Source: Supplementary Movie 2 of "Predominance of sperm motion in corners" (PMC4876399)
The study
The authors let bull sperm swim along narrow vertical microchannels of different shape and size, with no imposed flow, and image each channel head-on by confocal microscopy to map where in the cross-section the sperm swim.

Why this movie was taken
It is the example for circular channels, here a tube of 250 µm nominal diameter. Live sperm are stained with SYBR14 (green); the grey bright-field image shows the channel wall. It is a single view down the channel axis, in a thin optical section (about 13 µm) 20 µm inside the channel exit, so sperm swim roughly normal to the image plane. Sperm had to swim 7.2 mm to reach it. The default medium was viscous methyl cellulose buffer (nominal 20 mPa s, pH 7.5), at room temperature. Recordings used 500 ms intervals for 30 min; which part this clip covers is not stated. Playback is 5x real time. Scale bar 45 µm.

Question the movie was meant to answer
Where in the cross-section of a circular channel do sperm pass through the imaged plane?

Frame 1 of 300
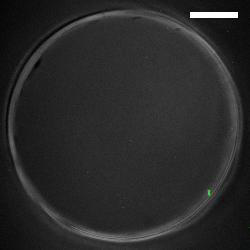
Bull sperm are pushers: a flagellum driven by dynein motors sliding axonemal microtubules sends bending waves tailward and propels a flattened head about 9 µm long. SYBR14 crosses intact membranes and binds the DNA packed in that head, so each signal marks a head from a live cell, while the unstained tail goes unseen. At this scale viscosity overwhelms inertia, and no imposed flow carries the cells, so a sperm reaching this plane has most likely swum the 7.2 mm through methyl cellulose, which approximates the viscosity of reproductive tract fluids. In other work, sperm meeting a surface tend to stay there, through steric contact of the beating flagellum, which tilts the head toward the wall, and through hydrodynamic attraction. The experiment asks whether a smoothly curved wall, with no corners to collect cells, also holds them, and whether any part of its circumference is favoured.

Right now the tube is almost empty: one labelled head lies in the section, within a few micrometres of the inner wall, and none occupies the open lumen. Its small, slightly elongated profile fits a head crossing the plane steeply, perhaps partly edge-on. One cell is consistent with wall-following but cannot establish it, and a still frame cannot show that it is swimming.

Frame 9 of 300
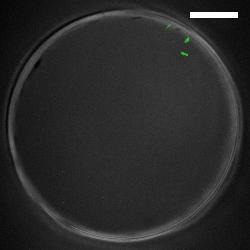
Sperm are now passing through the section one after another, and mostly along the wall. The first head fades within a step and is gone soon after. If each step is the stated 500 ms, that fits a cell swimming at tens of micrometres per second through a thin slice, driven by its flagellum since no flow is imposed. Two more heads then cross briefly at well-separated points on the wall, so several parts of the curved surface carry cells.

Three heads now share one arc. Two lie within a few micrometres of the wall, but the third sits roughly 15 µm inside it, so wall-holding is not absolute. Its profile, about 7 µm long, exceeds a bull head's width, suggesting it swims obliquely, perhaps leaving or approaching the wall. The near-simultaneous arrivals could be chance or loose grouping, which bull sperm show in viscoelastic fluids in other work. The central lumen stays empty, but the sample is still small.

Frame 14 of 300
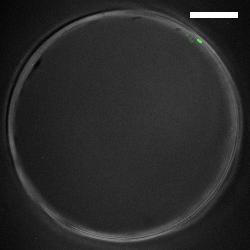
The group of three breaks up as its members leave the section at different rates. The sperm farthest from the wall is gone within one step and one wall cell by the next, while the other wall cell dims over several steps with only micrometres of sideways shift. That fading in place fits a slower cell swimming along the tube axis and sliding out of the slice, although a second cell following the same path could look similar. The staggered exits argue against a tightly bound cluster.

A bright head then appears almost against the wall, roughly 10 µm further round the same arc, and is probably a new arrival. Its long profile runs along the wall, as expected if the flat face of the head lies against the surface. In other work, bull sperm can slither this way even in low-viscosity media, the head aligned with the surface and the tail beating in the same plane (PMC4667638); here the unstained tail leaves this unconfirmed. The lumen centre remains empty, and repeated use of this arc could still be chance.

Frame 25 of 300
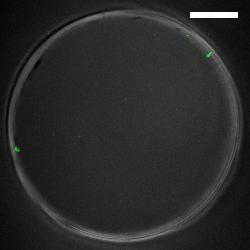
Sperm are now arriving at well-separated points around the tube, so the curved wall holds swimmers on several sides. The last bright head is gone within two steps, and after a lull, heads appear at opposite sides of the wall, then two more on other arcs, all within about 5 µm of the surface. The favoured arc noted earlier receives another cell but is no longer the main route, and the lumen stays empty.

The newest head on that arc points its long profile toward the wall, unlike the one that lay along it. Wall-following therefore probably does not fix how the flattened head is rolled, so slithering flat cannot describe every cell; this one may instead be pressing obliquely into the wall.

A faint signal persists near the site of the slowly dimming cell, flickering with only micrometre shifts. My earlier reading of a steady exit now looks doubtful: a stalled or wall-attached sperm at the slice's edge fits better, although out-of-focus light or wall-bound debris is possible.

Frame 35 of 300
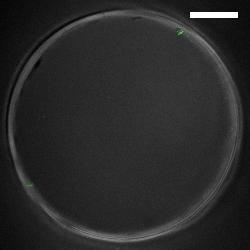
Wall-following sperm are reaching the section in sparse, irregular arrivals. Both heads seen earlier leave within two steps, about a second if steps are 500 ms, fitting free swimmers crossing a thin slice. The section then stays almost empty for several steps before two new heads appear on nearly opposite sides, each roughly 35 µm around the wall from the cells that left. They are probably different cells, because nothing is seen tracking along the wall between those sites. Separated by almost the tube's width, the pair is unlikely to be coordinated by flagellar flows, so chance timing is the simpler reading.

Both new cells lie within about 5 µm of the wall, and the lumen stays empty. Their weak SYBR14 signals suggest heads only partly inside the slice.

The faint signal persists through the lull while swimmers come and go, strengthening the case for a stalled sperm or attached material. The new head nearby lies about 9 µm away and is probably a separate arrival.

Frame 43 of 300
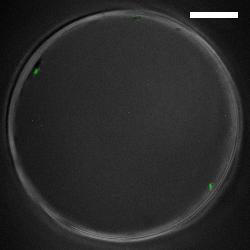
Sperm keep crossing the section in short visits along the wall, some with a sideways component. Both weak heads from the last note brighten at the next step, supporting the view that they were only partly inside the slice. One now lies about 9 µm further around the wall, its long profile parallel to it. Its flagellum probably drives it obliquely along the curved surface, although some of that shift could come from the rest of a tilted head entering.

After they leave, a bright and a fainter head appear about 15 µm apart on another arc. The faint one goes first; the other dims, shifts only a few micrometres and leaves, fitting a steeper path. Following a brief empty spell, heads arrive on nearly opposite sides, with a weak signal on a third arc. The lumen stays empty.

The faint lingering signal is no longer clear, so permanently attached material now looks less likely than a stalled sperm that moved on or out of focus.

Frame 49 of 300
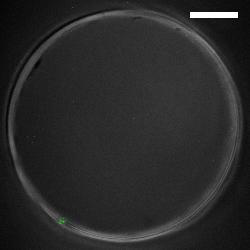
The curved wall now shows that it can guide sperm around the tube as well as along it. The head seen last time beside one arc stays for about five steps and shifts in one direction along the wall, covering roughly 10 µm before it fades. If steps are 500 ms, that is about 5 µm/s sideways, so its flagellum is probably driving it on a shallow helical path while wall contact holds it close. Its SYBR14 signal dims, recovers and dims again, which could mean its flattened head is rolling or bobbing at the slice's edge, although successive cells are possible.

The cell opposite brightens, edges about 3 µm toward the wall and is gone a step later, fitting a steeper, faster crossing. On the third arc a head is bright for only one step; the weak signal seen nearby earlier may be the same cell. After a nearly empty step, a patchy head appears against the wall on a different arc. The lumen remains unused.

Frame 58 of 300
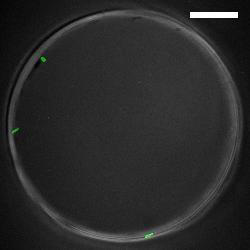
The wall now carries three sperm at once, on well-separated arcs, after several sparse steps, still with no cell in the lumen. The patchy head from before has left, and a bright head appears on an arc about a sixth of a turn away, then dims. A faint signal and then a brighter head follow in sequence, together spanning roughly 17 µm along the wall. One flagellum may be driving a single cell obliquely around the surface, its head bobbing at the slice's edge, but a second arrival is equally possible, especially as the brighter head then barely shifts.

The cell just over a quarter-turn around shows the clearest attitude change: its long profile, angled steeply to the wall, swings by roughly 50 degrees in one step while the head stays put. This suggests rolling or beat-driven wobble against the surface, supporting the idea that wall contact does not fix head orientation. The third head, compact and about 5 µm inside the wall, brightens from faint in one step, fitting a steeper entry.

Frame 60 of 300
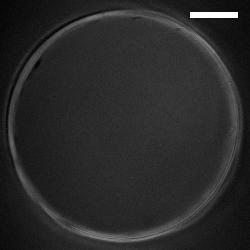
The wall is guiding sperm past this plane rather than pinning them there: all three swimmers leave within two steps and the section is now empty, wall and lumen alike. The compact head goes first, within one step, fitting the steeper path suggested earlier, its flagellum driving it almost straight along the tube.

The head that had swung its orientation fades to a faint, patchy SYBR14 signal shifted about 4 µm toward the wall, then disappears. That argues against a stuck cell wobbling in place and favours a motile one that rolled or wobbled as it swam on, although it could also have moved just out of focus.

The third head dims while its signal moves about 9 µm along the wall, then leaves. This fits oblique swimming around the curve, but a tilted head with only one part still in the slice would shift similarly. The empty section reflects sparse arrivals, and says nothing against wall-following upstream.

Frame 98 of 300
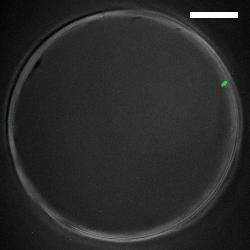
The wall goes on guiding sperm past this plane, but it also slows one cell almost to a stop. After the empty spell, about ten heads cross on well-separated arcs, all within several micrometres of the surface and most gone within 1.5 s, if steps are 500 ms. The lumen stays unused, and no single arc looks obligatory.

One cell stays for about 10 s. It enters some 7 µm inside the wall and slides roughly 14 µm around it in the first 1.5 s, then creeps only about 6 µm further over the next 6 s while closing on the surface. Meanwhile its long profile swings by about 60°, from tilted one way, through lying along the wall, to tilted the other. Its flagellum is probably still turning the head against wall contact that has taken away its forward progress, so the earlier guiding "rather than pinning" was too absolute. Its SYBR14 signal then fades over about 4 s to a trace at the same site, so the head may be tipping out of the slice rather than swimming on along the wall; dye loss or bleaching is also possible.

After another lull, a new bright head appears on a different arc, pointing steeply toward the wall, more evidence that wall contact leaves head orientation free.

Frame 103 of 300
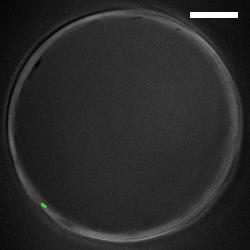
Sperm cross this plane one at a time, each swimming along the curved wall, which still holds cells on opposite sides of the tube. The steeply angled head from the last note is gone one step later. Pointing into the wall therefore did not stall it, and its flagellum probably carried it straight out of the slice.

In the near-empty steps that follow, a faint SYBR14 signal flickers briefly at the site where the slowed cell had dimmed. That cell has therefore probably stayed at the wall, mostly outside the slice, rather than swum away.

A dim head then appears almost opposite the departed cell. It is bright a step later, 7 to 9 µm further around. If this is one cell, its flagellum is probably driving it obliquely along the surface as more of the head enters the slice, although a tilted head entering would mimic some of that shift. This head sits almost against the wall with its long profile along it, unlike its predecessor, so both attitudes occur among wall-followers. The lumen stays empty.

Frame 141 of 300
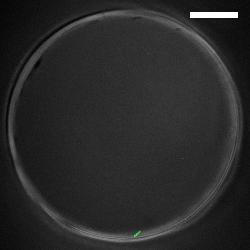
One sperm now crosses the open lumen, so the wall does not hold every cell. After the last wall cell leaves, the section is empty for about 3 s, if steps are 500 ms. Then a SYBR14 head appears roughly 20 µm inside the wall, brightens nearly 30 µm inside it a step later, and leaves only a faint trace in the next. It shifts 15 to 20 µm per step, more than 30 µm/s within the section, so its flagellum is driving it largely across the tube axis and away from the nearest wall. It may have left the surface just upstream; where it goes next is outside the slice. A wall cell crosses on another arc at the same time.

After some 6 s with no clear head, traffic returns to the wall. One head comes and goes at one site for about 4 s, another passes elsewhere, and a third strengthens from faint and stays. Over about 4 s this last head turns from tilted one way, through lying along the wall, to tilted about 35° the other way, with only a few micrometres of net travel. That is a second case resembling the earlier slow cell, and it turns in the same sense. Its slender profile, about 9 µm long, matches a full bull head seen partly edge-on, so the cell probably lies across the tube axis with its thrust spent against or around the wall.

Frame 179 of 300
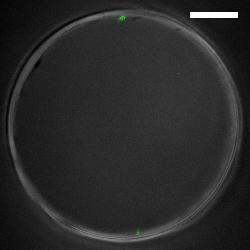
One sperm is now being held at the wall rather than passing it. The tilted head from the last note stays within about 3 µm of its place for another 19 s, if steps are 500 ms, while its long profile keeps swinging the same way, fast at first and then ever more slowly: about 45° to the wall at once, 70° after some 8 s, nearly perpendicular by the end. This smooth, slowing rotation favours one cell over two successive ones and a pivot about the wall-side end, so it has probably adhered by its head and is being turned by flagellar torque. In mouse sperm, loosely tethered cells also spin about their attachment (PMC4354980). Its SYBR14 signal falls by about half, probably as the flattened head turns edge-on or tips partly out of the slice, although bleaching could contribute.

Meanwhile about ten others pass, all at the wall. One drifts roughly 15 µm around it in 2 s, and one crosses within a few micrometres of the held head without being caught or dislodging it. Two appear about 12 s apart within a few micrometres of the same site on the opposite wall, probably different cells. The lumen holds no cell in this interval.

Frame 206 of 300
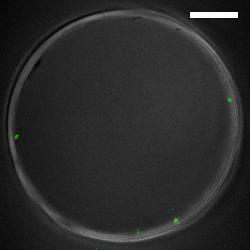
The curved wall is now holding one sperm while it guides others past, so contact with the same surface can have different outcomes. The held cell has stayed within about 1 µm for another 13 s, bringing its stay to roughly 36 s if steps are 500 ms. Its SYBR14 signal fades and it shows little further pivoting. Adhesion is therefore more likely than active pushing, though the cause of the fading is unclear: bleaching, tipping out of the slice or failing membrane integrity are all possible.

The other sperm arrive in bursts separated by lulls. Two heads about 23 µm apart share an arc, one lying along the wall and one steep to it, and both are gone within 2.5 s, so either attitude permits passage. In the fullest burst four swimmers occupy four well-separated arcs at once, and one of them moves about 10 µm around the wall in 2 s, consistent with oblique swimming. Three swimmers now occupy well-separated arcs again, all within several micrometres of the wall; the lumen stays unused.

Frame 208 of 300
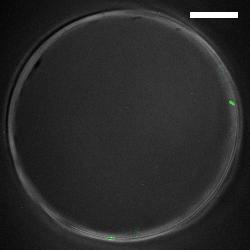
The wall guides two sperm onward and receives another within about a second, if steps are 500 ms. One swimmer leaves within a step. The cell across the tube dims as its remaining signal shifts about 6 µm toward and slightly along the wall, then disappears, probably because its flagellum drove it obliquely out of the slice, although a tilted head leaving could mimic that shift.

The third swimmer shifts only about 3 µm, mostly along the wall, but its head swings back and forth: oblique, then nearly parallel to the wall, then steeply oblique again, by roughly 60° per step. Flagellar beating probably rolls or yaws the flattened head against the surface while the cell stays in contact.

A new head appears faintly against the wall, then brightens with its long profile along it. It lies about 25 µm from the held cell, whose SYBR14 signal remains in place before fading almost to nothing, so the two are separate cells. That fading cannot distinguish detachment from bleaching or tipping out of focus. The lumen stays empty.

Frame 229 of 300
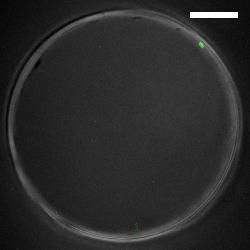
The wall keeps one sperm held while others swim past it, even close by. The held cell's faint SYBR14 signal brightens again after last time's near-disappearance and persists in place, so that fading was not detachment. Its stay now nears 50 s if steps are 500 ms. Recovery also makes bleaching or loss of membrane integrity poor explanations for that dip; the head probably tips or shifts partly out of the slice.

Swimmers pass it on both sides. One crosses within about 10 µm and moves away around the wall within a step. Another goes from faint to bright within about 10 µm on the other side, then creeps roughly 9 µm in the opposite direction over 4 s before leaving. Flagella probably drive both obliquely along the surface, and the held neighbour traps neither.

Elsewhere, both earlier swimmers leave. One head travels about 16 µm around the wall in 2 s, another clear case of oblique swimming if it is one cell. Single heads cross other arcs, the latest about 10 µm around from where that oblique swimmer left some 8 s earlier; the interval suggests different cells. All lie close to the wall, and the lumen stays unused.

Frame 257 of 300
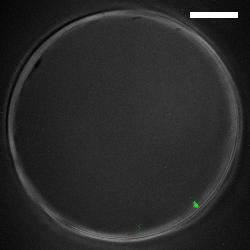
The wall goes on passing sperm singly, with lulls between arrivals. The last head leaves its arc at the next step, and after about 3 s, if steps are 500 ms, a bright head appears on another arc roughly 7 µm inside the wall for two steps. After a longer lull, a head with its long profile along the wall moves about 15 µm around it in 1.5 s, near 10 µm/s, so its flagellum is probably driving it on an oblique path. A one-step crossing follows almost opposite, then a compact head on a further arc. Their wide separations suggest different cells. The last three lie within about 5 µm of the wall, and the lumen stays unused.

The held cell's SYBR14 signal stays close to its site, now for about a minute, but only as a faint flicker. Motionless adhesion with the head mostly outside the slice fits best. My dismissal of bleaching or failing membrane integrity applies only to the brief dip; either could contribute to this sustained dimness.

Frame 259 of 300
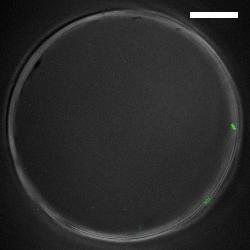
The curved wall is guiding one sperm around the tube as another arrives. Over about a second, if steps are 500 ms, the compact head from the last note moves roughly 11 µm along the wall and 4 to 5 µm toward it. Its profile lengthens to about 9 µm, a full bull head's length, set oblique to the surface; it then fades, now lying along the wall. Its flagellum is probably driving it obliquely into contact, where the surface turns the flattened head parallel. That resembles alignment by steric contact, though rolling, or a tilted head passing through the slice, would mimic some of this change.

The newcomer, about 70 µm around the wall, goes from faint to bright within a step with hardly any sideways shift, fitting a steeper entry. It sits within a few micrometres of the wall, tilted to it. The separation makes coordination between the two unlikely. The held cell's SYBR14 signal remains barely detectable, and the lumen stays empty.

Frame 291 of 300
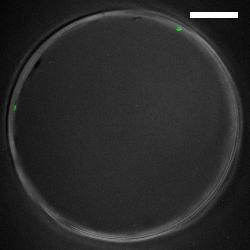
The sperm are still using the wall, which now turns over most of its swimmers quickly but keeps one in place for several seconds. Both earlier cells leave. A faint SYBR14 signal about 8 µm further around from the newcomer's site, 2.5 s later if steps are 500 ms, is probably its departing head. If so, my steeper-entry reading was too simple, and its flagellum then drove it partly around the surface.

On another arc a faint head holds its place for about 3.5 s, then turns bright for 3 s more, with only 2 to 3 µm of travel. Its long profile flips from steep on one side to oblique on the other and back between steps, then the signal drops away within a step. This erratic turning differs from the held cell's smooth pivot and fits a live sperm rolling or yawing against the wall under its own beat, stalled but not firmly stuck, which then leaves the slice.

After a nearly empty spell, a compact head appears about 27 µm around from it, probably a different cell, while another lies along the wall roughly 170 µm across the tube. The held cell's signal flickers at its site, then becomes indistinguishable from background. Detachment, tipping out of the slice and dye loss cannot be separated. The lumen stays empty.

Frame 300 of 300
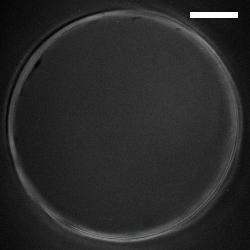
The wall keeps turning over its swimmers, and two of them are being steered around it in opposite senses. Over about a second, if steps are 500 ms, the cell lying along the wall shifts roughly 11 µm around the surface and the compact one about 5 µm the other way, before both leave. Each flagellum probably drives its own oblique path, because a shared circulating drift would carry both the same way, although tilted heads crossing the slice could mimic some of the shift.

A third head enters faintly, brightens about 5 µm closer to the wall and is gone a step later. A fourth then crosses at the wall on a distant arc, faint, bright and dim in successive steps, as a head should when it swims through a thin slice. The section ends empty, with no return of the held cell's signal.

Across the clip, sperm reach this plane on many arcs, nearly always within several micrometres of the wall. The clearest exception is the swimmer that crossed the lumen 20 to 30 µm inside it; the early cell about 15 µm inside is the next. A smooth curve therefore holds most sperm without corners, and the roughly 75 crossings show no favoured arc, although that number could not reveal a weak preference.

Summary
Bull sperm swim through this tube as wall-followers: each flagellum drives its head forward while contact with the curved surface, probably steric with some hydrodynamic attraction, keeps it close. Times assume 500 ms per frame, about 150 s in all. Roughly 75 SYBR14-stained heads cross, sparsely and irregularly, and most are visible for only 1 to 2 s, as expected of free swimmers passing a thin slice. At about 4 s one of three grouped heads lies roughly 15 µm inside the wall. At 55 s a single head crosses the open lumen 20 to 30 µm inside it, moving more than 30 µm/s across the section. By 12 s heads appear on well-separated arcs, and by 24 s one drifts about 10 µm around the wall, so some paths are probably oblique. Some cells linger at the wall: one for about 10 s from 33 s, turning as it slows; one from about 67 s, which pivots, dims and is lost by about 145 s while others pass it; and one for about 6 s near 135 s, its head flipping in place. In the last seconds two sperm shift in opposite senses around the wall, and the section ends empty.

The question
Sperm cross the plane at the periphery, about nine in ten within 5 µm of the wall's inner edge, on many arcs and without corners to collect them. The movie answers this clearly for wall versus lumen: single heads lie at the wall in frames 1 and 103, and heads on separate arcs in frames 43 and 208. Frame 111 holds the main exception and frame 9 the next; no labelled head was found within about 70 µm of the tube axis in any of the 300 frames. Crossings are spread around the circumference with no detectable favoured arc, though about 75 cells could not reveal a weak bias. By contrast, most heads in the study's square-channel movie lie at the corners. One plane, 150 s and a live-cell stain cannot show where sperm swim upstream or reveal unstained cells.

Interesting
First, two sperm slow or stop at the wall and pivot smoothly in the same sense (about 34 to 41 s and 67 to 85 s), the second then staying in place as its signal dims. They may have adhered by the head while the flagellum still beat; tethered mouse sperm also spin about their attachment (PMC4354980). I am fairly confident the second was held, but not why, and two cells cannot show that the sense is fixed. Tail imaging, an added dead-cell stain and anti-adhesive wall coatings would test this.

Second, some heads shift 5 to 16 µm or more around the wall within a few seconds, in both senses, and two do so oppositely at the end. This suggests individual helical paths rather than shared drift. In other work bull sperm also spiral along cylindrical walls, but against an imposed flow (PMC4031982). Confidence is moderate, since tilted heads crossing the slice mimic such shifts. Fast three-dimensional tracking with passive tracer beads would separate them.

Third, wall-following heads lie along the wall or steeply to it, and some swing by 50 degrees or more in a step (by frame 58, and again in frames 206 to 208). Rolling may continue during contact, so slithering flat may not be required; in other work about 39% of bull sperm within 4 µm of a wall were slithering (PMC4667638). Confidence is moderate, as the slice cuts heads partially. High-speed imaging of head and tail at several viscosities would test it.

